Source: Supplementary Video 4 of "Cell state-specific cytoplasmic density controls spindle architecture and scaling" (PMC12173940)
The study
The authors drive mouse embryonic stem cells (R1/E line, stably expressing tubulin::GFP) towards neural fates in adherent culture, and compare spindles of undifferentiated and early-differentiated cells by live imaging, biochemistry and physical perturbation.

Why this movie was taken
It is part of the comparison of microtubule growth in the two cell states. Cells were transiently transfected with EB1::tdTomato (grey), which labels growing microtubule plus ends; tubulin::GFP is not shown. Left: a mitotic early-differentiated cell (about 48 h in neural differentiation medium, according to the methods). Right: a mitotic undifferentiated stem cell. Each is a single confocal z plane, 0.4 s per frame. The signal is cumulative: each frame adds to the previous ones, so the picture starts almost black and brightens by construction. Brightness of each panel is scaled to its own last frame. Scale bars 5 µm.

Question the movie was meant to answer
Where in the spindle does the signal from growing microtubule ends build up, and does this distribution differ between the two cell states?

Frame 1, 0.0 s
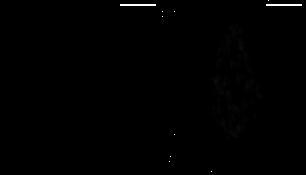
Each cell is building a mitotic spindle, a bipolar array of microtubules that captures chromosomes and aligns them before segregation. Its microtubules turn over within seconds to minutes: new ones arise at centrosomes, around chromatin and, through augmin, from the sides of existing microtubules, and their plus ends mostly grow away from the nearer pole. EB1 binds the freshly polymerised cap of a growing plus end and leaves as that lattice matures or the end shrinks, so each EB1::tdTomato spot should mark active growth. Summing frames turns these brief visits into a map of where growth is frequent or EB1 lingers, which can be compared between stem and early-differentiated cells.

In the undifferentiated cell, growing ends already occupy much of a bipolar spindle: separate patches of EB1 fill an outline about 15 µm long, broad at the middle and tapering to two poles, with neither pole clearly dominating. This shape suggests metaphase, though chromosomes are unlabelled. The patches look sparse only because the sum has just begun: an unsummed recording of this same cell shows about 80 EB1 spots along the spindle in a single exposure. The early-differentiated spindle is not yet detectable; because each panel is scaled to its own last frame, that does not mean its microtubules are growing less.

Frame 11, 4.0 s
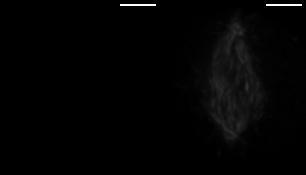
Plus ends in the undifferentiated spindle are growing along shared, mostly pole-to-pole paths. Over 4 s the scattered EB1 patches merge into streaks that converge on both poles. The unsummed recording of this cell shows why: spots with a clear direction move at about 0.28 µm/s (middle half 0.23-0.35), and most travel from a pole toward mid-spindle. Each end would therefore advance only about 1 µm in this time, and longer streaks probably combine several ends on neighbouring or bundled microtubules. The oblique line by one pole supports this: it is already about 5 µm long at 0.8 s, too long for one comet, so it may be a bundle or weak EB1 binding along the lattice.

EB1 builds up at both poles, along the spindle flanks and across the middle. One mid-spindle spot is prominent from 0.8 s; unsummed, it is a cluster of EB1 that lingers for about 3 s and then disperses. Bursts of 2-6 s, in which many ends grow together, occur at kinetochores in other cells (PMC4457160), so this could be one, though kinetochores are unlabelled. A faint fringe outside the spindle suggests sparse astral growth. The early-differentiated spindle remains undetectable, so the states cannot yet be compared.

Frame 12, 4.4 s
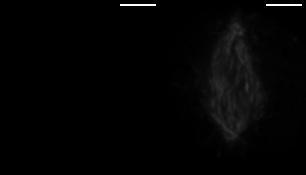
The undifferentiated spindle shows no new arrangement of growth over this 0.4 s. At the comet speed measured in this cell, a plus end would advance only about 0.1 µm, less than the microscope can resolve, so newly added EB1 signal falls almost on top of the last. The same pole-converging streaks, flanks and oblique line near one pole brighten slightly. That fits ends continuing to grow within an already established bipolar array, but the summing alone would keep old streaks in place, so their persistence does not show that the bundles themselves are stable.

The mid-spindle spot illustrates this. It still stands out in the sum, although the EB1 cluster that made it has by now largely dispersed in the unsummed recording. The early-differentiated spindle is still undetectable, so the two states remain uncompared.

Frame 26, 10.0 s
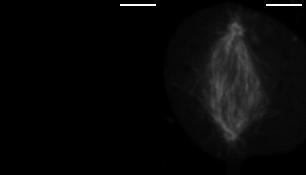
Plus ends in the undifferentiated spindle keep entering the same bipolar array, and repeated growth now fills in its flanks. At about 0.28 µm/s each end would advance only 1-2 µm in 5.6 s, so the long, nearly continuous fibres must combine many ends. The strongest new build-up is at one pole and on the fibres just leaving it, where ends starting near the centrosome are still crowded together; stretches of both flanks, one of them near mid-spindle, gain almost as much, probably where several growing microtubules share a bundle. The mid-spindle spot gains little while its neighbours catch up, as expected after a short-lived EB1 cluster, whether a kinetochore burst or a chance grouping of ends.

Both poles gain EB1 around small, slightly darker centres, as expected if microtubules start growing from material surrounding the centrioles, although EB1 can also bind centrosomes directly. Short rays beyond the poles and faint lines reaching toward the cortex now support sparse astral growth. A weak haze, probably unbound EB1, reveals a rounded mitotic cell at least 20 µm across. The early-differentiated spindle remains undetectable.

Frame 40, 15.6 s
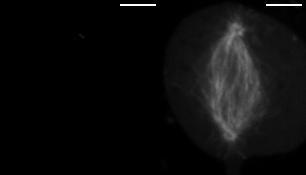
EB1 in the early-differentiated cell has accumulated enough at one small site to become detectable, appearing by 14.8 s and growing into a pair of tiny specks by 15.6 s. This is probably at or near a spindle pole, where many microtubules start growing close together and EB1 can also bind the centrosome, but the rest of the spindle is not yet visible to confirm it. Its appearance marks a summed signal crossing the display threshold, not the onset of growth. If it is a pole, growth or EB1 retention is more concentrated there than elsewhere in that spindle.

In the undifferentiated cell, plus ends keep growing throughout the same bipolar array. Both flanks and the fibres converging on the poles gain EB1 together, so the spindle body remains about as prominent as its poles. A faint line near the cortex beyond one pole, clearer from 13.6 s, adds to the evidence for sparse astral growth.

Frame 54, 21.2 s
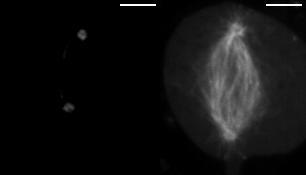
The early-differentiated cell now reveals a bipolar spindle whose EB1 is concentrated at its poles. A second site crosses the display threshold at 16.0 s, and both grow into rounded clusters just over 1 µm wide, which confirms the earlier guess that the first was a pole. The poles lie about 10 µm apart, against about 15 µm in the stem cell, so this spindle is shorter, though this is one cell of each kind. Patchy darker centres fit growing ends crowded around centrosomes, with direct centrosomal EB1 binding a possible contributor.

Faint arcs along one flank, visible from about 20.4 s, are the first sign of growth in the spindle body. They lag the poles, so EB1 accumulates there more slowly; a threshold hides weaker signal and exaggerates the gap, but cannot reverse this order. In the stem cell, poles and body keep gaining EB1 together while the whole spindle tilts by about 5°, clearest in the unsummed recording; such swaying is often driven by astral microtubules pulled from the cortex, but no force is reported here. This is the first real contrast: probably relatively more growth or EB1 retention at the centrosomes of the early-differentiated cell, and relatively more along the spindle body in the stem cell.

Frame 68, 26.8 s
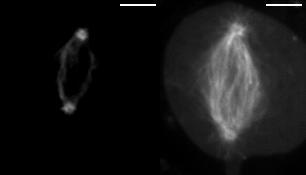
Growing plus ends in the early-differentiated cell have now traced out the spindle body, mainly along its edges. EB1 along the first flank joins up between the poles by about 24 s; the opposite flank crosses the threshold around then and reaches both poles by 26.8 s, outlining a spindle roughly 10 µm long and 5 µm wide. The poles still lead, supporting the earlier contrast. The interior stays dark apart from faint strands near one pole, so growth is probably sparser there than in the stem cell, whose fibres cross the whole body. One confocal plane and a display threshold could exaggerate the hollow. Short strands branching outward from the first flank may be early astral growth.

The stem spindle keeps its arrangement while one flank strengthens. A streak there ends abruptly near mid-spindle. In the unsummed recording, several growing ends run along it away from the pole at about 0.24 µm/s and fade near that same place, so the streak is a path used by successive ends. They may stop at a kinetochore, though mature kinetochore fibres usually change length too slowly to show comets (PMC4457160); non-kinetochore microtubules or loss of focus remain possible.

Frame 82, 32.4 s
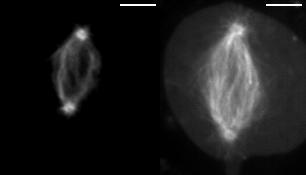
Plus ends in the early-differentiated cell are also growing through the spindle interior, only less often than along its edges. Faint EB1 strands extend from one pole past mid-spindle by 28.8 s, then spread and join the flanks, leaving two narrow dark pockets elongated along the spindle axis. The hollow I described earlier was therefore partly a threshold effect. The pockets are probably gaps between bundles in this plane, although unlabelled chromosomes could contribute.

Growth outside the main flanks is emerging too. The outward strands now connect to a straight, oblique line running back to one pole, and short rays surround both poles by 32.4 s, strengthening the case for astral growth from the centrosomes. The poles still clearly exceed the body.

In the stem cell, the distribution barely changes: EB1 along one flank rivals the poles, and its abruptly ending streak strengthens. The contrast between states thus holds, but as a difference in proportion, not an absence of growth inside the early-differentiated spindle.

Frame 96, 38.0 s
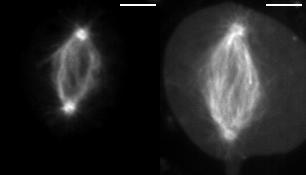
Plus ends in the early-differentiated cell are growing outward from the centrosomes as well as into the spindle, which firms up the case for asters. Fine rays fan out around both poles, reaching 2-3 µm by 38.0 s. The oblique line from one pole appears to lengthen past the flank, from roughly 5.5 to 7 µm, mostly by about 36 s. This probably does not show ends advancing toward the cortex: once its outer stretch is visible, it gains signal no faster than the cytoplasm beside it, so EB1 deposited earlier is mainly crossing the threshold.

A faint haze around this spindle from about 37 s is probably unbound EB1 in the cytoplasm, plus out-of-focus astral ends. The interior pockets fill slightly while the poles remain dominant.

The stem spindle keeps its distribution, with a body still comparable to its poles. Rays also spread from its poles, and at one of them they reach about as far as in the early-differentiated cell, so a difference in the asters is not established. The clear contrast remains within the spindle itself: EB1 is more concentrated at the centrosomes of the early-differentiated cell.

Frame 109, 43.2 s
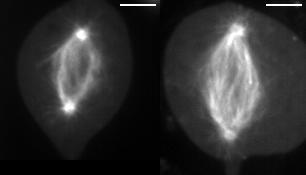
Soluble EB1 in the early-differentiated cell has now added up enough to show the whole cytoplasm. The outline emerges from about 39 s and is clear by 40.8 s; its rapid, cell-wide appearance marks a threshold crossing, not EB1 release. It reveals a teardrop-shaped cell about 16 µm wide, tapering beyond one pole, so mitotic rounding looks incomplete, perhaps because an attachment persists. Its profile in this plane covers about 245 µm², against at least 350 µm² in the stem cell, both slightly cut off by the frame, so smaller cell size could contribute to the shorter spindle, though one plane cannot give volume.

Astral rays stay fine and mostly short. The oblique line ends about 3 µm short of the cortex and stands out from its surroundings no more than it did at 38 s, while the main flank keeps gaining. Little EB1 is therefore being added along it, as expected if its microtubule stopped growing or left the plane.

The interior pockets remain, yet exceed the cytoplasm, as expected from sparse or out-of-focus growth. Poles still dominate the early-differentiated spindle: its interior has reached at most about 40% of the polar signal and its strongest flank about 75%, against about 65% and 95% in the stem spindle, which keeps its body-wide distribution.

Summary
Both cells hold a bipolar spindle whose microtubules keep growing while its overall form stays steady. EB1 binds growing plus ends briefly, and summing frames shows where those visits are frequent or prolonged. In the stem cell, scattered EB1 at 0 s merges by 4.4 s into fibres converging on two poles about 15 µm apart. An unsummed recording of the same cell shows ends moving at about 0.28 µm/s, mostly from the poles toward mid-spindle. By 21 s growing ends have filled the flanks, interior and poles together, with sparse astral rays. The spindle tilts by about 5° between 16 and 21 s and later partly returns; otherwise later frames mainly strengthen this pattern.

The early-differentiated spindle emerges late, as its signal crosses a display threshold: one pole by 15 s, the second at 16.0 s, the flanks at 20-27 s and weaker interior strands from about 26 s, spreading past mid-spindle by 29 s. Astral rays follow, then the cell outline at 39-41 s. Its poles lie only about 10 µm apart. This order ranks signal strength; it does not show assembly. Neither spindle visibly elongates or separates into two halves, which fits metaphase, although chromosomes are unlabelled.

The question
In the early-differentiated cell, EB1 builds up most at the poles, next along the flanks and least in the interior. In the stem cell it spreads along the whole body, with poles only comparable to the strongest fibres. The 21.2 s and 32.4 s frames show this most vividly, but the threshold exaggerates it there. By 43.2 s the background outside both cells is close to black, so the last frame is the fairer comparison: relative to its brightest pole, the strongest flank reaches at most about 75% and the interior about 40% in the early-differentiated cell, against about 95% and 65% in the stem cell. The polar signal is clipped, so these are upper limits. A difference in the asters is not established.

The movie answers partly: the distributions clearly differ in these two cells, but one plane of one cell per state cannot establish a general difference. Separate scaling rules out comparing absolute growth. Summed EB1 also cannot separate centrosomal nucleation from crowding, longer growth or EB1 held at the centrosome, as in epithelial cells (PMC5668257).

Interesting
1. The early-differentiated cell sends a straight EB1 line about 7 µm from one pole, outside the main flank. From about 36 s it gains little over its surroundings, so it probably records EB1 deposited earlier, by ends that passed or by lattice binding, more than steady growth. The line is clear; its cause is uncertain. Unsummed kymographs of this cell with tubulin::GFP would separate moving comets from static binding.

2. One stem-cell fibre ends abruptly near mid-spindle (26.8-43.2 s). Unsummed, successive ends run along it from the pole and fade near the same place. It might lead to a kinetochore, but moving comets are not typical of kinetochore fibres (PMC4457160), and the ends could leave the focal plane. That it is a shared path is fairly clear; what stops the ends is not. Z-stacks with labelled kinetochores would test it.

3. Both cells narrow beyond one pole, the early-differentiated cell into a taper and the stem cell into a thin stalk, and both spindles point roughly that way. Retraction fibres have been thought to act as local cues that orient spindles, though monopolar spindles in one study ignored them (PMC7521479), so a remaining attachment or a bridge to a sister could guide these. The shapes are clear, but alignment in two cells may be chance. Measuring spindle angles in many cells, then cutting the stalk with a laser or using micropatterned adhesion, would test this.

